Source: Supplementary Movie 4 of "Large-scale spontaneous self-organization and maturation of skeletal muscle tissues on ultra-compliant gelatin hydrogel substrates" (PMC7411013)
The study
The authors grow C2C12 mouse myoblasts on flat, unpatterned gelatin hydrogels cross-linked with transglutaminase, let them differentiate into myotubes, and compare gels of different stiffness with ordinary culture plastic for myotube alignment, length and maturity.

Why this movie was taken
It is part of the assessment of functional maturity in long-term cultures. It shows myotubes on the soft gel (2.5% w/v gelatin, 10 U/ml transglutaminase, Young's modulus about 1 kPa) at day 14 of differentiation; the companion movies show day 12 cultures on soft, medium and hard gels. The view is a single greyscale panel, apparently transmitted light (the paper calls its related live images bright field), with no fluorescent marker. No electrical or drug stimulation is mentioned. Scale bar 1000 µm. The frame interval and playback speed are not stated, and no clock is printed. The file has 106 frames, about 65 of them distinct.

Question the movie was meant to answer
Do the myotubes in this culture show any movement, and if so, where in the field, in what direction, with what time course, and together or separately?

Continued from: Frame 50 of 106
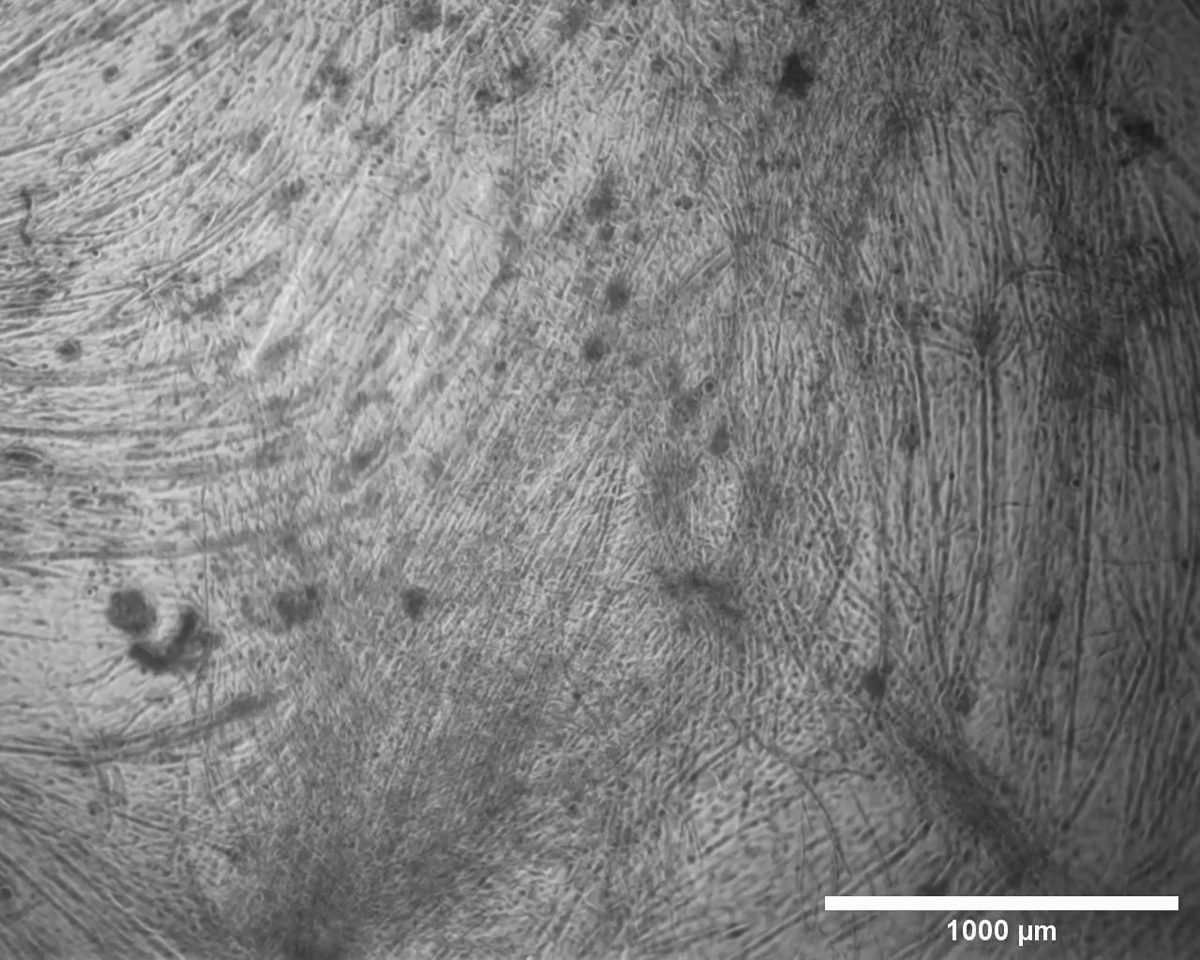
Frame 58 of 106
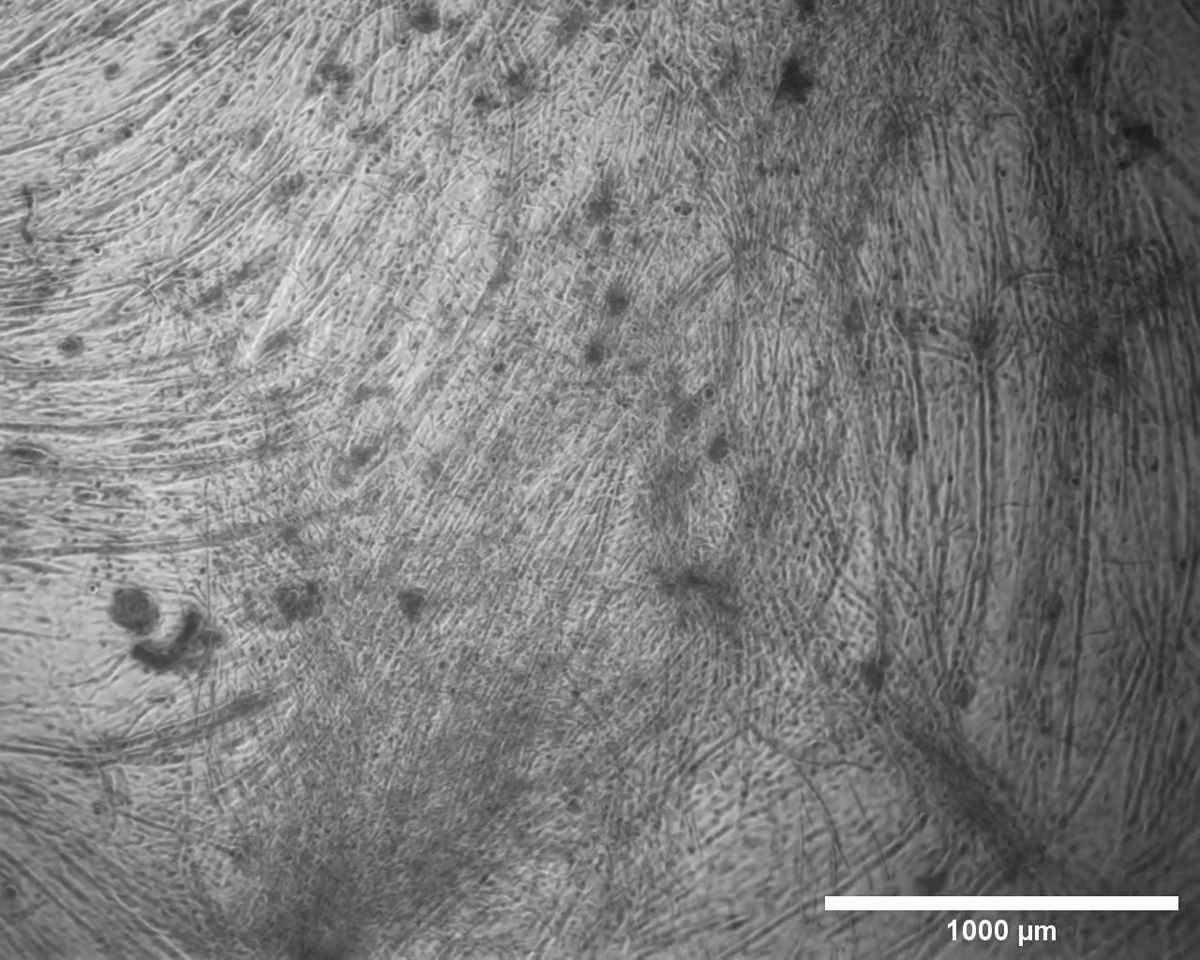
The sheet releases only partly, then contracts again without reaching rest. In frame 51 the arc's large clumps swing 13–16 µm past their resting position toward the diagonal band, while the crowded middle is still well shortened. Probably the arc's myotubes have relaxed and the contracted middle drags them along. In earlier pulls the arc moved the opposite way, so it was then probably generating force of its own. By frame 52 the arc has swung back and the middle reaches its loosest point, the upper clumps recovering to about 40% of their hold displacement.

The sixth contraction starts in frame 53, when the knot at the end of the thick diagonal band rises more than 25 µm. It slackens by about 10 µm in frame 56 and tightens again to frame 58, where knot and clumps have regained nearly 90% of the fifth hold's deepest shortening. The dark patch slides about 15 µm toward the arc from its loosest position. This is better read as one tetanus interrupted by a partial relaxation than as an independent twitch. Probably firing resumed before calcium had been cleared, and the dip at frame 56 is another sign of incomplete fusion.

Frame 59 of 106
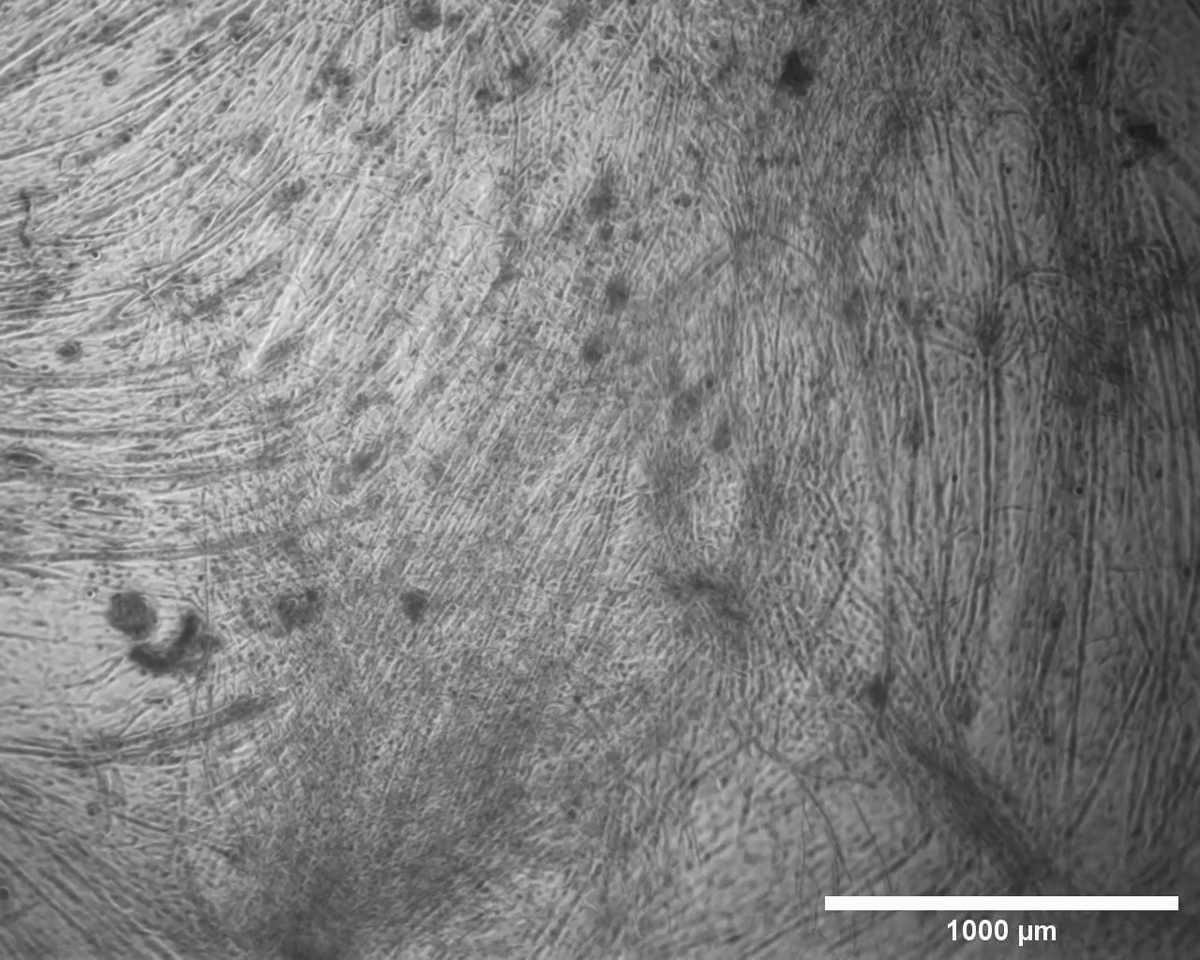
The sheet releases its sixth contraction abruptly, and this is the largest single-step recovery so far. The knot at the end of the thick diagonal band drops about 60 µm, roughly twice what it gained after frame 50 and three quarters of its displacement. The clumps just above the dark patch rise about 25 µm and those higher up mostly 15–20 µm, a little under half of theirs. The middle therefore gives back much of the shortening left from the long fifth hold, so lasting slippage of its attachments now looks unlikely as the main cause of that hold.

Probably firing has stopped and calcium has fallen enough for many cross-bridges to detach nearly together, letting the stretched gel and neighbours recoil. The arc moves about 10–20 µm toward the diagonal band in the same step, which brings its large clumps close to rest already, so this time it does not lag as it did at frame 50. Shared relaxation or passive coupling could explain this. The dark patch moves about 15 µm toward the straight domain, so the sideways recovery is still incomplete.

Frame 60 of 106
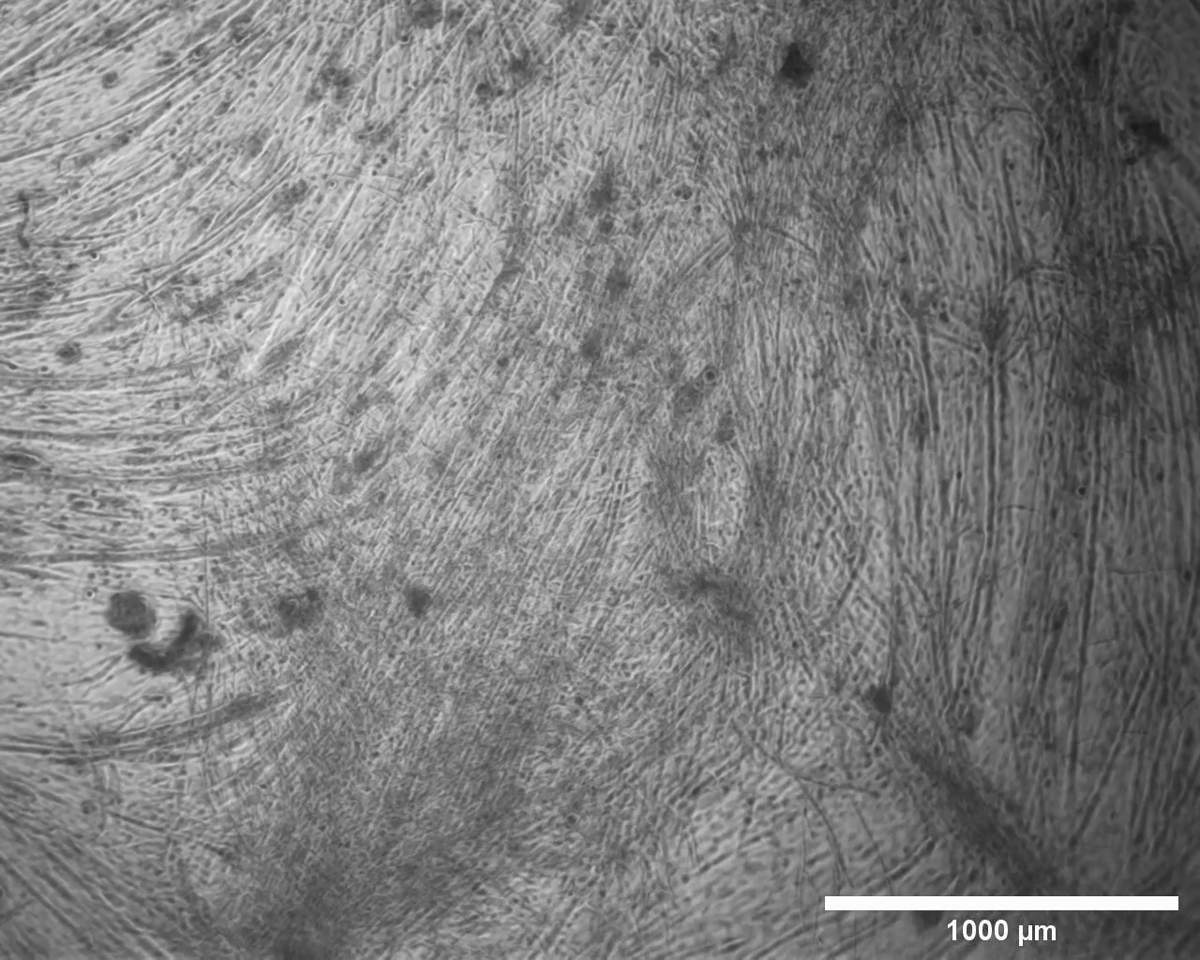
The sheet keeps relaxing from its sixth contraction, and the parts that lagged now catch up. The small clumps of the upper middle rise about 20–30 µm and the dark patch slides roughly 10–20 µm toward the straight domain. Nearby straight-domain myotubes move outward by about 10–15 µm. The knot at the end of the thick diagonal band drops only another 15–20 µm, far less than in the previous step. The large clumps beside the arc stay put.

As in the fourth cycle, the knot recovers most of its distance first and the dark patch follows. That order could mean that myotubes pulling toward the arc release later because calcium removal is staggered, or that thicker tissue there recoils more slowly against viscous drag. Sideways recovery was therefore delayed rather than lost, which further weakens lasting slippage. Fine texture also sharpens, consistent with slower motion, but this frame alone cannot show that the sheet has reached rest.

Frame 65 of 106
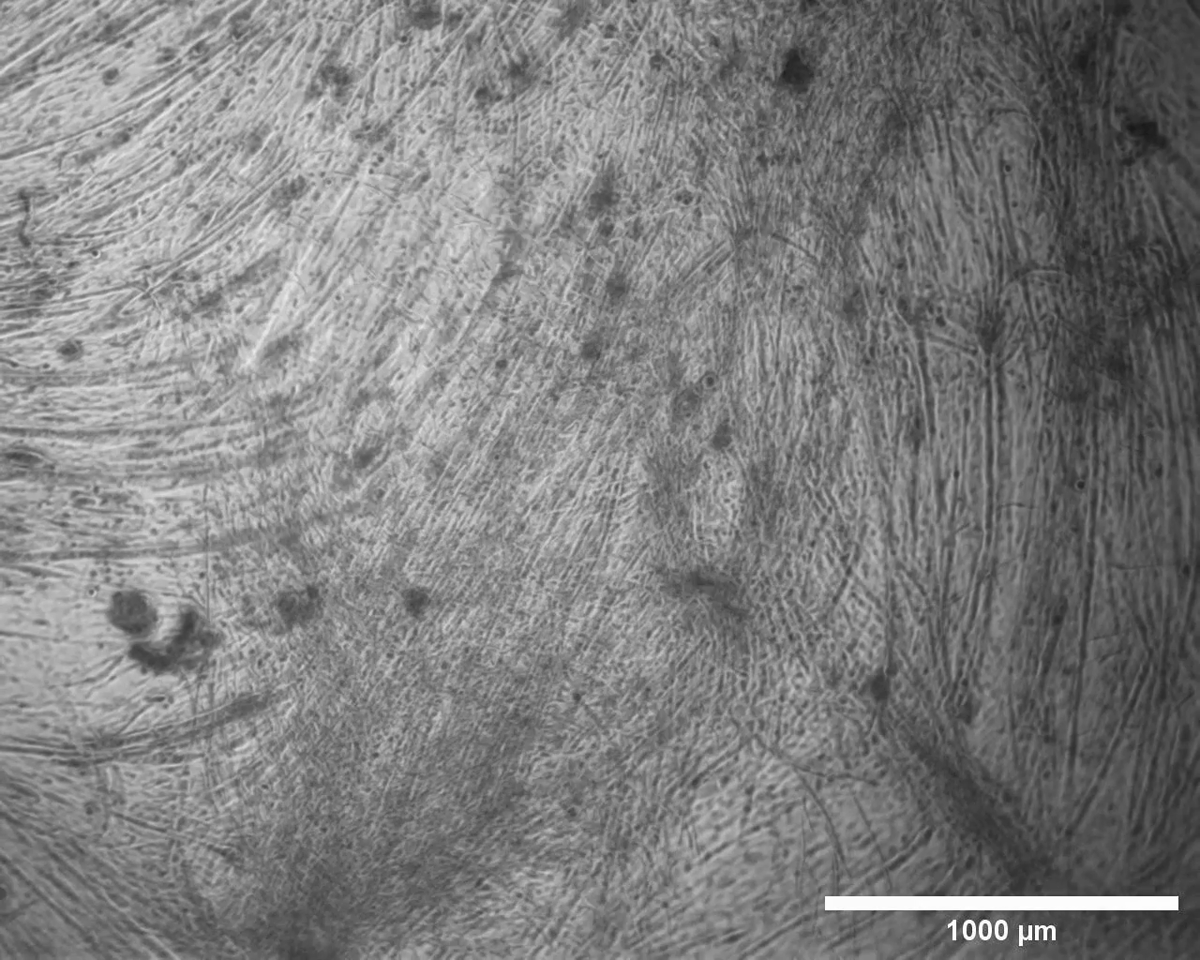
The sheet settles, rests, then contracts a seventh time. From frame 60 to about frame 63 the upper clumps creep up a last 7–8 µm and the dark patch slides about 6 µm back toward the straight domain, in ever smaller steps. Relaxation from the sixth contraction thus had a slow tail, probably late cross-bridge detachment or viscous recoil of gel and tissue. By frame 64 movement has almost stopped, so calcium was probably back near resting levels.

The new pull appears essentially within one frame step. By frame 65 the knot at the end of the thick diagonal band has risen about 33 µm, the clumps just above the dark patch have dropped about 22 µm and those higher up mostly about 15–20 µm. The patch slides about 20 µm toward the arc, as in the earlier brief pulls. The arc's myotubes have moved about 10 µm away from the diagonal band, though the large clumps beside them only 2–5 µm.

The long hold therefore neither stopped spontaneous activity nor visibly weakened either component of the pull. Probably the myotubes fired and released calcium again, but this single step cannot show whether the contraction will be brief or sustained.

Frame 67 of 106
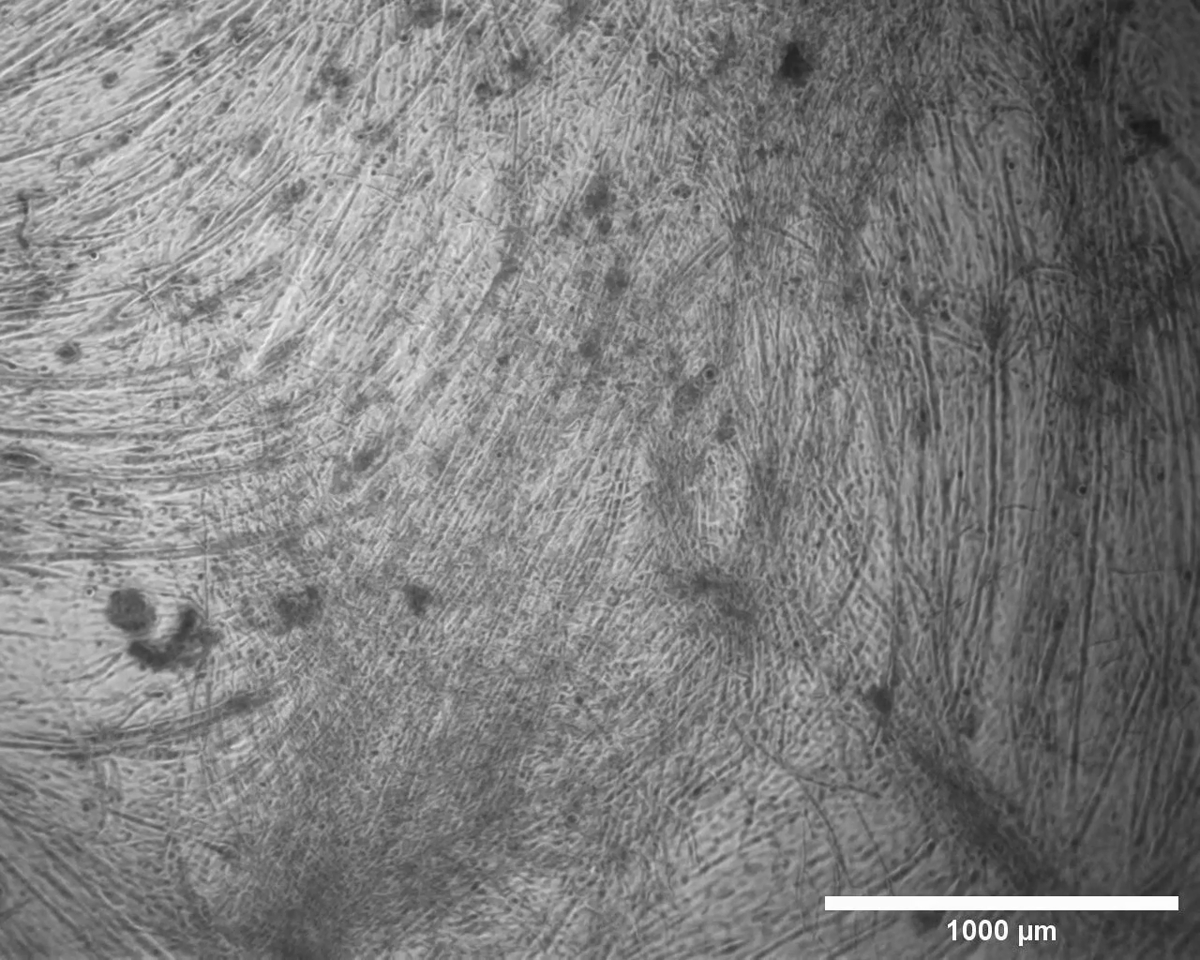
The sheet lets go of its seventh contraction without a hold, so this was another brief twitch. The knot at the end of the thick diagonal band drops about 15 µm by frame 66 and 18 µm more by frame 67, cancelling its rise. The clump just above the dark patch and the larger one at the top of the crowded middle rise about 17 µm, mostly in the second step, so the knot again leads the release. The dark patch slides about 16 µm back toward the straight domain.

The arc again runs late. In frame 66, while the middle is already lengthening, the arc holds its pull or moves slightly further, and its large clumps go 5–8 µm more in the contracting direction. By frame 67 it has given back about half or more. The arc is therefore not simply following the middle. Later firing, slower relaxation or a delayed mechanical response in its myotubes could each explain the lag.

Calcium reuptake probably kept pace with firing here. The same tissue can produce both short twitches and long holds, favouring variable bursts of activity over permanent failure to clear calcium.

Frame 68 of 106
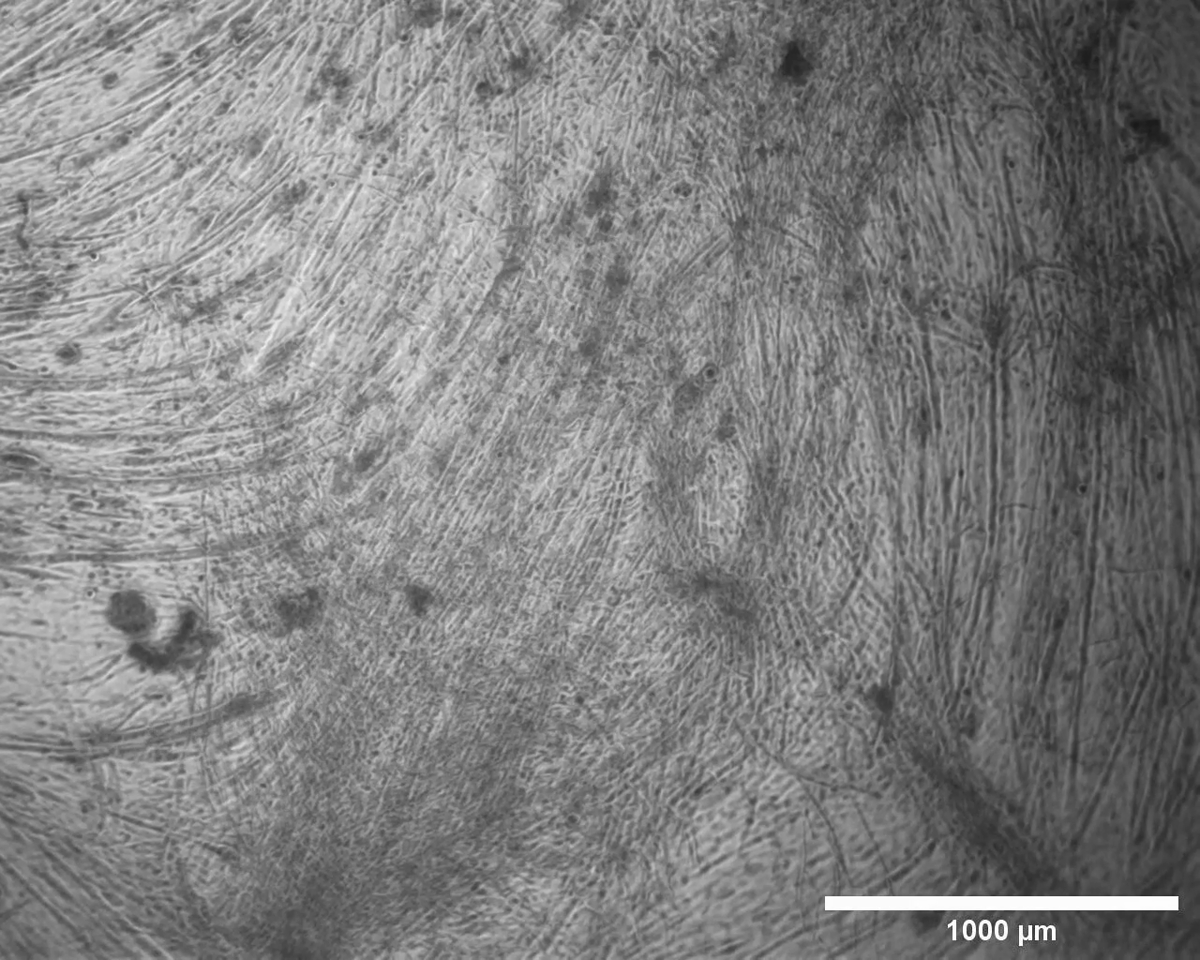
The sheet has almost finished relaxing from its seventh contraction, and no clear new pull has begun. The upper-middle clumps and the large clump at the top of the crowded middle rise a last 3–7 µm, and the dark patch moves about 3 µm toward the straight domain. The arc, which lagged in this twitch, settles by a similar 2–5 µm toward the diagonal band, together with its large clumps. The knot at the end of the thick diagonal band shifts about 4 µm sideways and edges up about 3 µm, too little to call a pull.

Most force was therefore probably lost by frame 67, leaving a small tail of late cross-bridge detachment or slow recoil in the gel and thicker tissue. The shared, shrinking movement resembles the tails of earlier relaxations. The landmarks lie mostly within about 5 µm of the resting positions reached before the first twitch, so little shortening was left behind. If calcium is now near resting levels, as seems likely, the myotubes can fire again, but one quiet step cannot show how long the rest will last.

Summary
By day 14, C2C12 myotubes form a dense, locally aligned sheet that shortens repeatedly and recovers without any mentioned stimulation. Probably spontaneous depolarisation releases calcium, myosin pulls on actin, and the soft gel and neighbouring cells recoil once calcium is cleared. No clock or interval is given, so times are frame numbers.

The movie opens on the tail of a relaxation, and the sheet is at rest by frame 4–5. Brief contractions peak at frames 7, 10, 14 and 21, each largely reversed within one to three frames. A fifth begins at frame 25, deepens to frame 28 and holds, with ripple, to a maximum at frame 48. It releases partly over frames 49–52, tightens again from frame 53 to 58, and lets go at frames 59–60. A brief contraction follows at frame 65. After the last note, brief pulls continue near frames 69, 77, 84, 95 and 102, with a slightly longer one at 88–90 and no second long hold. The landmarks return mostly to within a few micrometres of rest between them.

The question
Largely answered. Movement spans the field and is strongest in the crowded middle and adjoining straight domain, where tissue converges from above, below and the straight domain while the dark patch slides toward the arc. Brief pulls shift the knot by 28–37 µm, the upper clumps by about 15–30 µm and the patch by about 20 µm; at frame 48 these reach about 94, 50–70 and 39 µm. The arc also moves in every pull, 10–16 µm in brief ones and up to about 30 µm in the hold, away from the diagonal band and so opposite to the upper clumps. Movement is collective within a frame or two, but the arc often starts or relaxes up to a frame later than the middle (frames 20–21, 49–50, 65–66). Rate in seconds, speed and which myotubes actively pull remain unresolved.

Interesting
First, the same tissue twitches and holds, and the hold is not smooth: knot, upper clumps and arc fluctuate by roughly 5–15 µm on it. That fits an unfused tetanus, in which successive twitch-like responses add (PMC5021327), better than a steady calcium leak; the movie's legend also names tetanus contractions. No comparable hold appears in the three day 12 companion movies, but each shows one field. Calcium imaging with membrane-potential recording, plus tetrodotoxin, would test whether bursts of firing cause it.

Second, the arc lags and, at frame 51, is dragged past rest while the middle is still contracted. It therefore probably contracts on its own rather than following passively. Cultured rat myotubes can fire bursts almost together, apparently through electrical connections (PMC5095645), so a slightly delayed spread is plausible here. My confidence is moderate for the lag and low for the cause. Faster calibrated imaging of calcium and displacement, with local optogenetic activation, could test it.

Third, the knot recovers its height before the upper clumps and the sideways shift recover (frames 22, 59), and the landmarks regain rest after the long hold. The soft gel may store the load elastically and protect attachments. Recovery is clear here, but the gel's role is a guess. Traction-force microscopy with beads in gels of different stiffness, under matched stimulation, would test it.

